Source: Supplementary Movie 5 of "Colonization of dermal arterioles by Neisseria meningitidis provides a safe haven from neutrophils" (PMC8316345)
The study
The authors graft human skin onto immunodeficient SCID/Beige mice, so that human dermal vessels join the mouse circulation and carry mouse blood. They inject the bacteria intravenously, image the graft in living, anaesthetised mice by spinning-disk confocal microscopy, and study how mouse neutrophils respond in different vessel types.

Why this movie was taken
It is part of the examination of arterioles. It shows one infected human arteriole. Grey is the human endothelium (injected UEA-1 lectin), green is iRFP-expressing N. meningitidis, and magenta is mouse neutrophils (injected anti-Ly-6G antibody). No depletion or blocking treatment is mentioned. The movie opens with a title card reading 6 hours post-infection; the description says the first 6 h of infection, so the exact time span is unsure. It is described as a maximum intensity z-projection, and the last frame is a 3D rendering of the vessel in a wire box. Frame interval and scale bar are not stated for this movie.

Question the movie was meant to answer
Where are neutrophils relative to the infected arteriole and its bacteria, and what do they do there?

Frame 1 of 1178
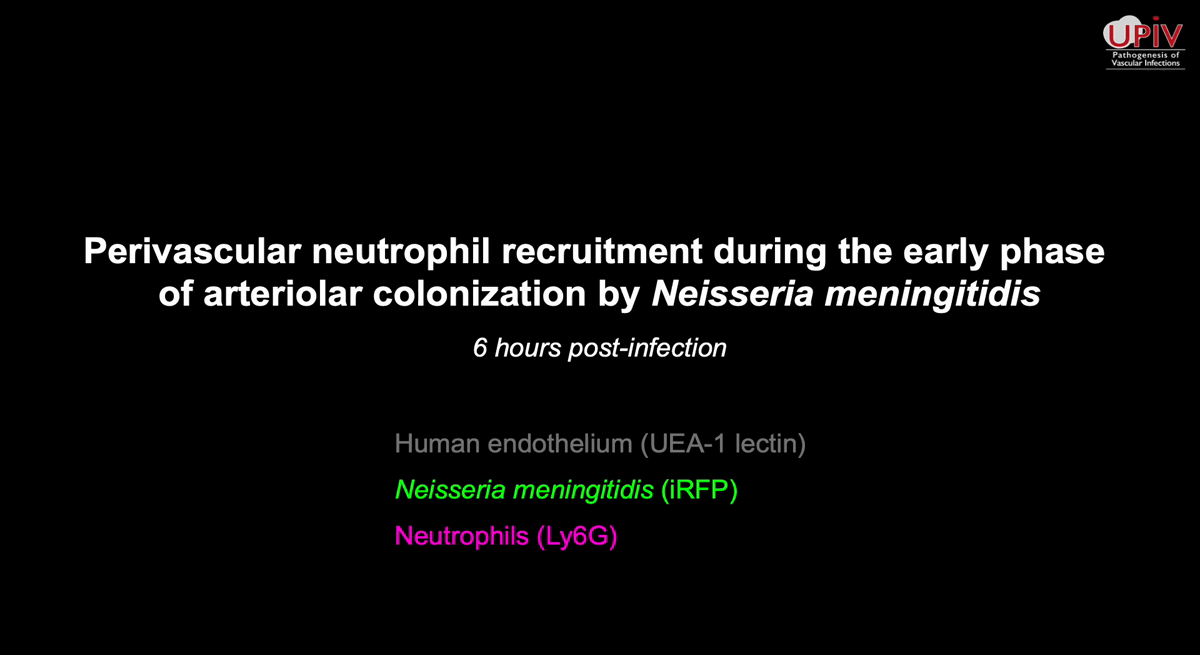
The system is a human dermal arteriole that carries mouse blood and is followed while Neisseria meningitidis colonises it. In other work on this graft, type IV pili were the main mediator of meningococcal adhesion to human dermal vessels (PMC3554624); this human specificity is why the graft is needed. Arterioles in such grafts carry high-shear flow, with wall stress about five times that in venules (PMC12711198), and they usually support little leukocyte adhesion. That restriction is thought to come mainly from the endothelium and not from flow (PMC5438556). Neutrophils mostly leave the blood through venules, where selectins support rolling and integrins support arrest before the cells cross the wall and crawl through tissue. An infected arteriole therefore poses a problem: phagocytes may struggle to reach bacteria on its luminal side.

The movie asks where neutrophils, marked by Ly-6G, go relative to the UEA-1-labelled wall and the iRFP bacteria. UEA-1 marks human endothelium, so unlabelled mouse vessels could also carry neutrophils that seem to lie outside the arteriole, and a projection cannot by itself separate cells in the lumen from cells above or below it.

No tissue is visible yet. This title card places the infection at 6 hours and names perivascular neutrophil recruitment in early colonisation, which is the authors' reading; bacterial load, neutrophil position and movement remain to be seen.

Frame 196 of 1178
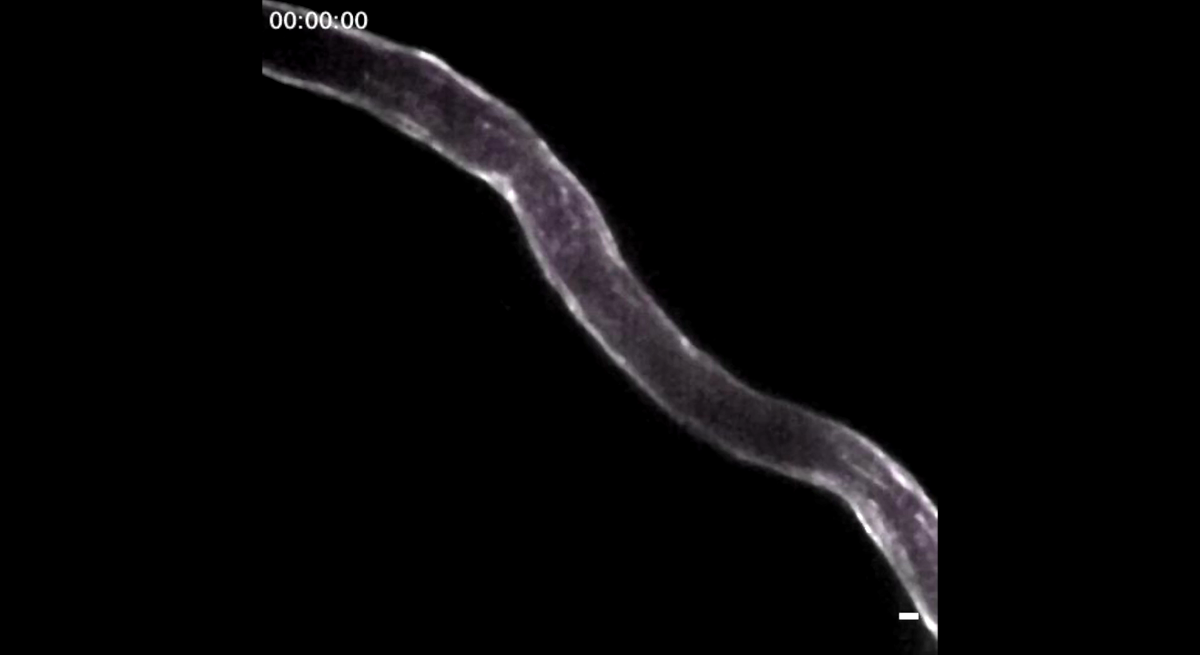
At the start of the recording the arteriole is a quiet, intact conduit about 40 µm across: UEA-1 traces a continuous human endothelial wall along a single unbranched tube of nearly even calibre. Fine lectin-bright streaks run along its length, as expected if endothelial cells or their borders are aligned with flow.

No iRFP bacteria stand out on the wall, and no distinct Ly-6G-positive cell sits inside or beside the vessel. Attached meningococci may still be too few or too dim to detect. The faint, diffuse Ly-6G signal confined to the vessel is probably free antibody in plasma, perhaps with fast-moving neutrophils blurred by flow; its patchiness may only reflect depth. The dark surroundings show no recruited neutrophils yet, giving a baseline for later arrivals.

The clock reads zero after a card announcing a 6 h time-lapse post-infection, so the recording probably follows the first 6 h.

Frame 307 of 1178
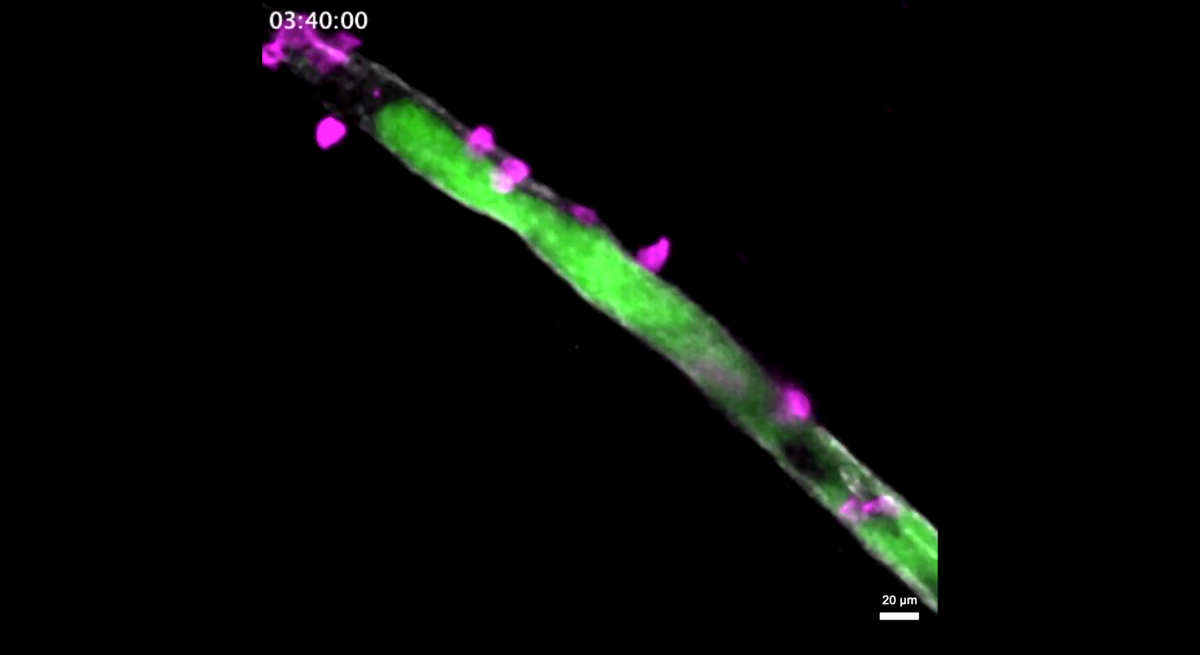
Meningococci go from undetectable to filling much of this arteriole, lose ground abruptly, and begin to refill it as neutrophils gather along its outside. A faint iRFP patch marks the wall at 1:40. By 2:20 separate patches sit along both walls, the bacterial area having grown about ninefold in 20 minutes, and at 3:00 bacteria run the whole imaged length. That spread is probably too fast for division from one patch, so sites seeded below detection and capture of blood-borne bacteria likely contribute. By 3:20 the iRFP area has dropped by a third to a half: one end is bare and the far stretch is nearly so, although their walls remain visible. The far stretch partly refills by 3:40; the bare end does not. Detachment or local clearance could explain the loss, and vessel movement may add to it. The arteriole also straightens and narrows, from about 40 to 34 µm.

Neutrophils are in the tissue from 0:20, and single cells touch the wall at 0:40 and 1:00, before bacteria are detectable; these contacts do not last. From 3:20 seven or eight lie along the vessel. This favours recruitment through surrounding tissue, perhaps after exit from a nearby venule, although no crossing is seen, and cells overlapping the lumen could be above, below or inside it.

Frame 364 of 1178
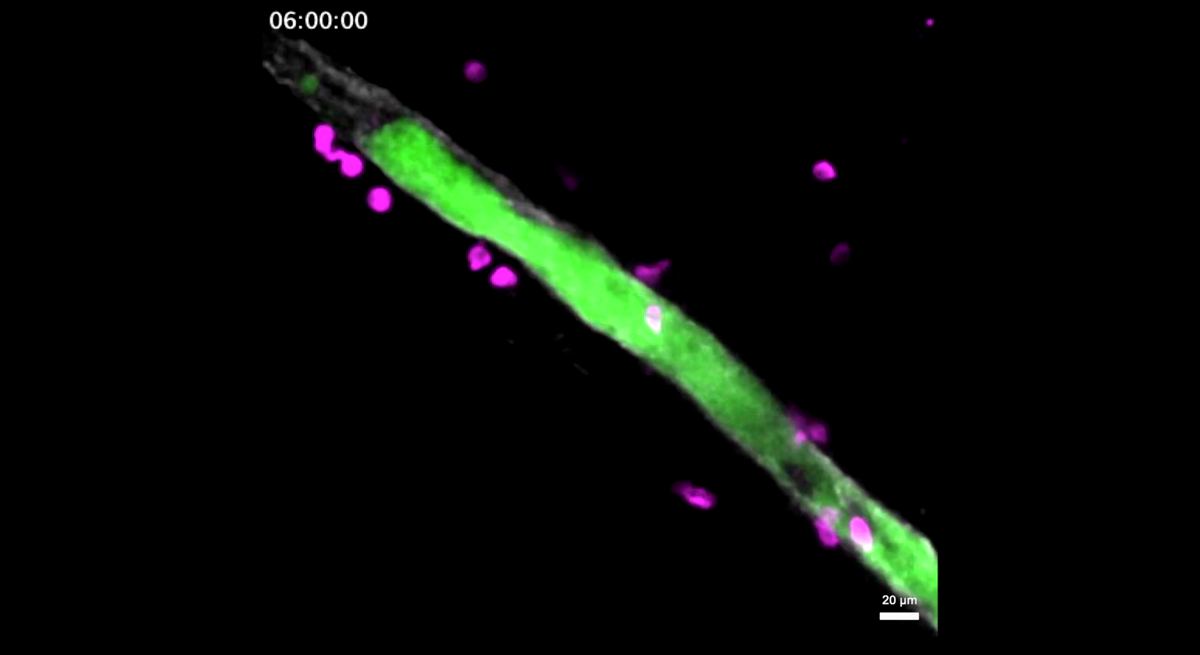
The bacterial mass fills in again and then persists as a stable plug, while neutrophils keep moving along the arteriole's outside without visibly eroding it. The iRFP area grows by roughly a quarter until about 5:00 and then levels off, suggesting regrowth or packing that has run out of room. Its blunt edge barely moves, and the bare end gains only a small, faint bacterial spot after the neutrophil cluster there thins out by 4:20, although another group stays beside the blunt edge from 4:40 onward. One dark gap near the far end stays open in the same stretch throughout, with neutrophils repeatedly passing over it or sitting beside it; local clearance, trapped blood cells or poor seeding could keep it open.

Ly-6G-positive cells change position and shape between time points, as crawling cells would, although 20-minute sampling prevents secure tracking. Early on nearly all touch the vessel outline; by 6:00 about half stand off from it or lie farther out in the dermis. Those clear of the vessel carry no detectable iRFP, so there is no sign that they have fed and left. Cells overlapping the lumen come and go, which fits passage over or under the vessel better than sustained feeding inside it, though depth remains unresolved.

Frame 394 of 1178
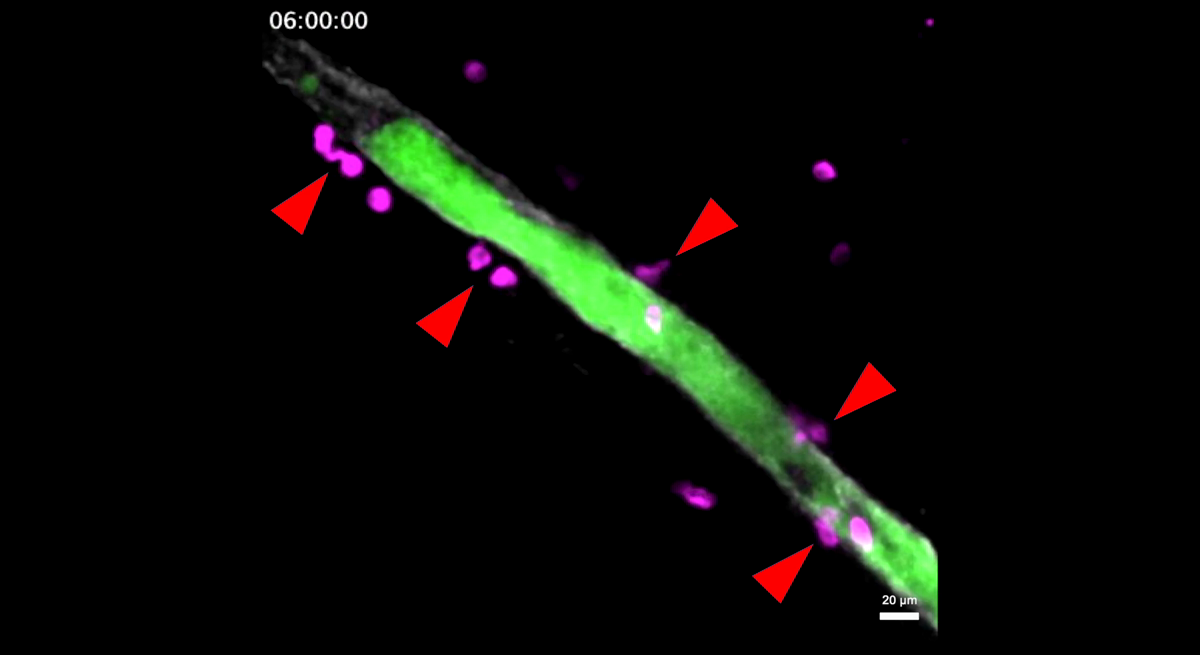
The infection does not advance here: the recording is held at 6:00 while the authors' arrowheads pick out five sites where neutrophils flank the arteriole on both sides. Most of these Ly-6G-positive cells lie just outside the UEA-1-labelled wall, though two of the groups partly overlap its edge. The two cells most clearly overlapping the lumen are left unmarked; their depth cannot be read in projection.

At this endpoint, neutrophils are close to the infection but mostly separated from the packed meningococci by the vessel wall. Signals from the infected endothelium or surrounding dermal cells could draw them there, but the movie does not identify the cue.

The plug is not unbroken: between the two marked groups near the far end, the bacterial signal still has dim gaps. Local feeding, unlabelled blood cells or uneven bacterial packing could explain them, and a still image cannot distinguish these.

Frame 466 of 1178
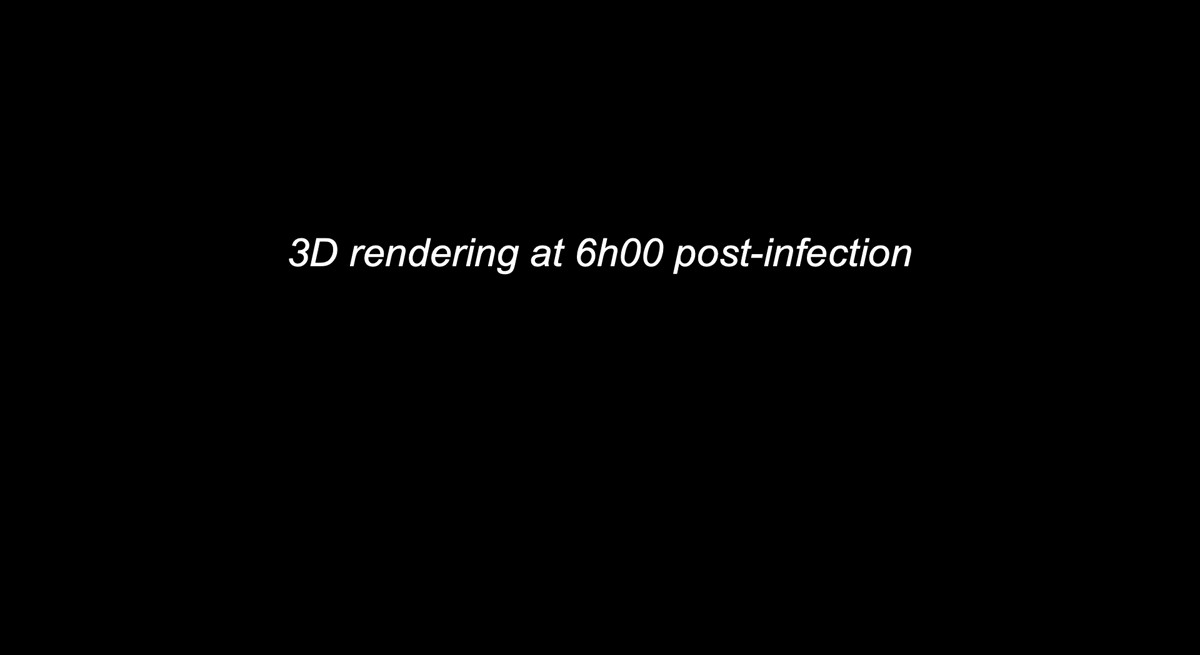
The biology has not moved on: this card replaces the tissue and announces a 3D rendering at 6h00 post-infection. That matches the 06:00:00 clock on the last image of the arteriole, so it strengthens the reading that the recording follows the first 6 h of infection and that the packed lumen and flanking neutrophils are its endpoint.

Depth is what the projection could not settle. If the two Ly-6G-positive cells overlapping the bacteria lie above or below the UEA-1 wall, they are perivascular like their neighbours. If they lie inside it, some neutrophils have reached the luminal meningococci, and feeding becomes possible. The rendering may also show whether the dim gaps near the far end touch those cells. A single time point can place neutrophils relative to the wall, but it cannot show how they got there or whether they are killing bacteria.

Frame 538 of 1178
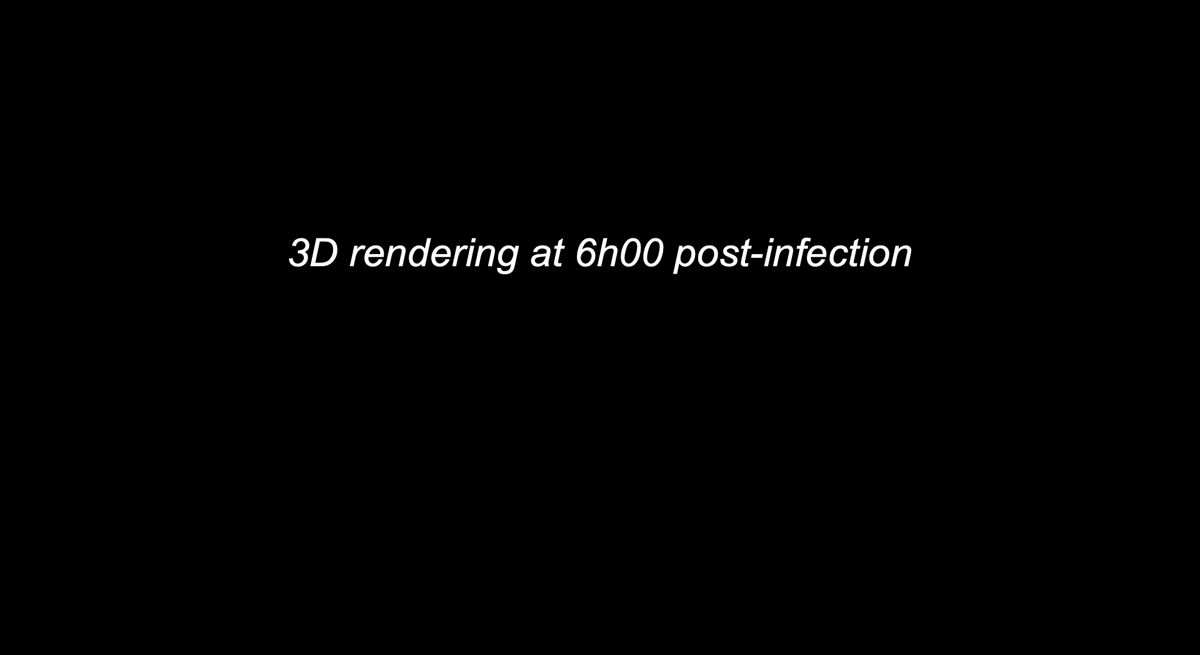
The infected arteriole gives no new evidence over this interval, because the same card announcing the 6h00 rendering stays up and no tissue is shown. The last observed state therefore stands: meningococci pack most of the lumen, while most Ly-6G-positive neutrophils lie beside the UEA-1-labelled wall. Whether the few neutrophils overlapping the bacteria are inside the vessel, or pass above or below it, remains open until the rendering appears.

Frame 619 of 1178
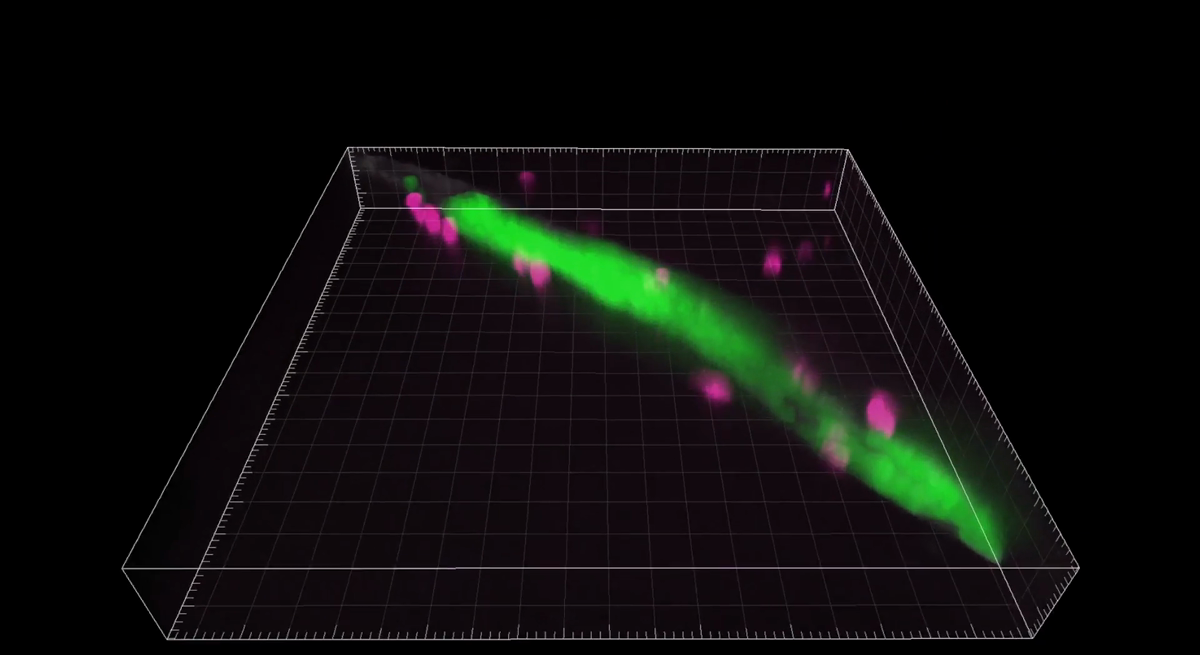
The tissue is not changing here, because this is one 6 h volume being tilted. It does show that at least one neutrophil that seemed to sit among the meningococci is outside the bacterial column. As the view tips, the Ly-6G-positive cell nearest the far end separates from the packed iRFP signal and ends up clear above it. That makes it perivascular, lying over the arteriole, and not feeding on the column at this moment.

The mid-vessel neutrophil also shifts toward the upper edge but stays blended with bacterial signal. It ends at the upper limit of the imaged volume, where the vessel itself comes very close to being cut off, so it may lie on the upper wall, in it or just inside. Another pale cell at the lower edge near the far end remains ambiguous.

The dim gaps nearby contain no obvious Ly-6G signal, which weakens local feeding as their cause at this time point. UEA-1 is visible mainly at the bare end, so elsewhere the bacterial column must stand in for the lumen, and axial blur limits precision.

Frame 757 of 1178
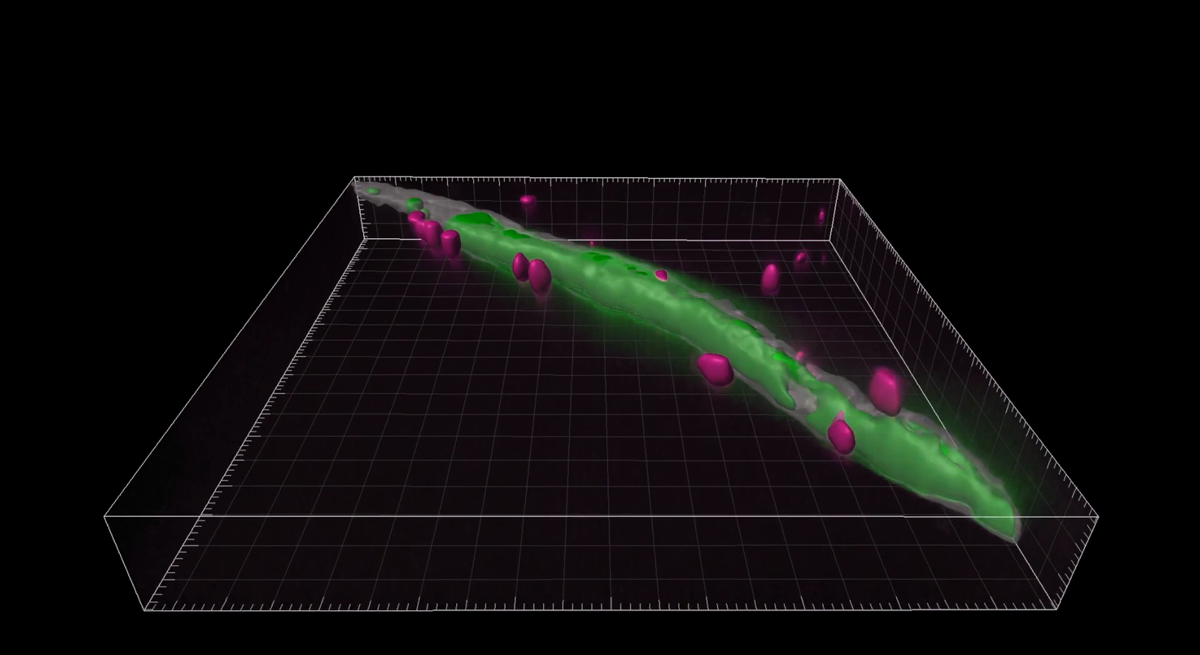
The biology is still the single 6 h state, but the volume is now redrawn as surfaces, which restore the human endothelium as a reference. The UEA-1 wall forms a nearly continuous sleeve around the meningococci, so the infection reads as intravascular, with neutrophils arrayed mainly along the outer face of the wall.

The pale Ly-6G-positive cell I left ambiguous near the far end now shows a rounded main body bulging outside the wall and a small paler tip overlapping it, so it is mostly perivascular but may touch or enter the wall. The mid-vessel neutrophil shows only a small cap. That cap lies at the top limit of the imaged volume, so it is probably a cell cut off by the edge of the recording, and its side of the wall cannot be read.

The dim stretch near the far end becomes a real break in the bacterial surface within an intact-looking wall. A neutrophil lies close by outside, but none is visible filling the break, so feeding remains unsupported. These surfaces depend on chosen thresholds, so contact or crossing at the wall is not resolved.

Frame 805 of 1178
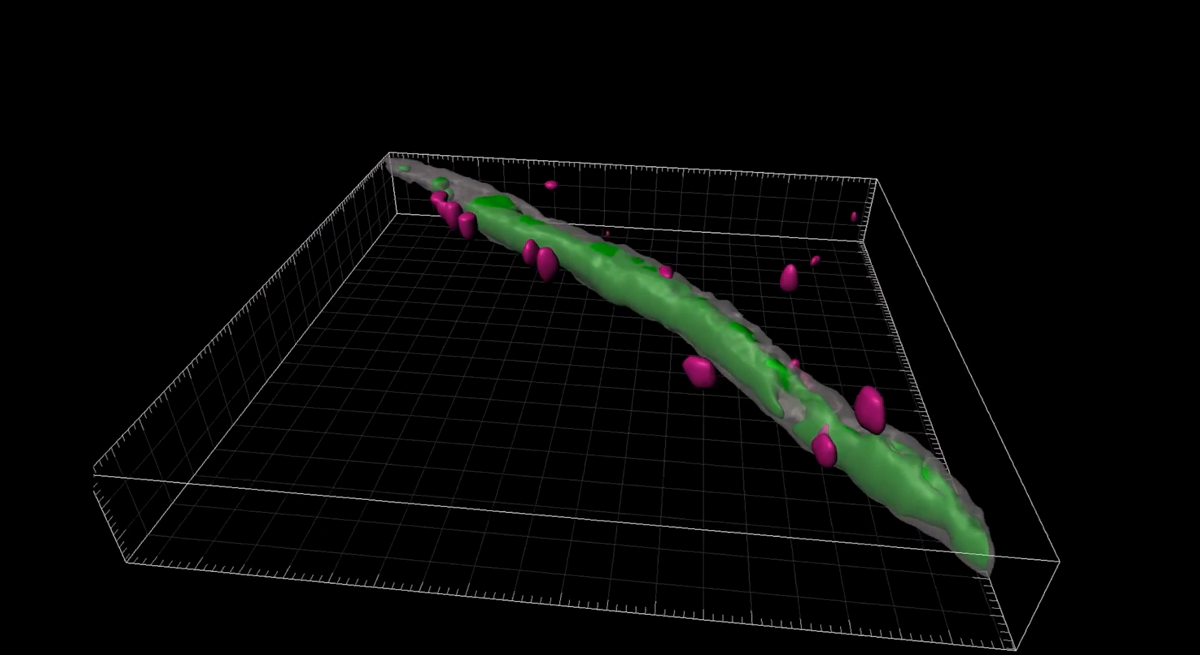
The infected arteriole is still in its one 6 h state; the view swings round it and the unthresholded signal drops away, making the boundary between infection and tissue easier to read. The UEA-1 wall encloses the meningococcal column along most of its length, and the neutrophil below mid-vessel now shows a clear gap from the wall. It is therefore near the infected vessel without touching it, perhaps moving through the dermis toward or past it.

The rounded neutrophil near the far end keeps its main body outside, with the paler tip still overlapping the wall as if seen through the translucent UEA-1 surface. The tip appears in front of the bacterial surface but beneath the lectin one, so the cell may be pressing into or spanning the wall, although blurred depth and threshold choice could create the same overlap. The direction of any crossing cannot be read from one time point. The nearby break in the bacteria still contains no visible neutrophil.

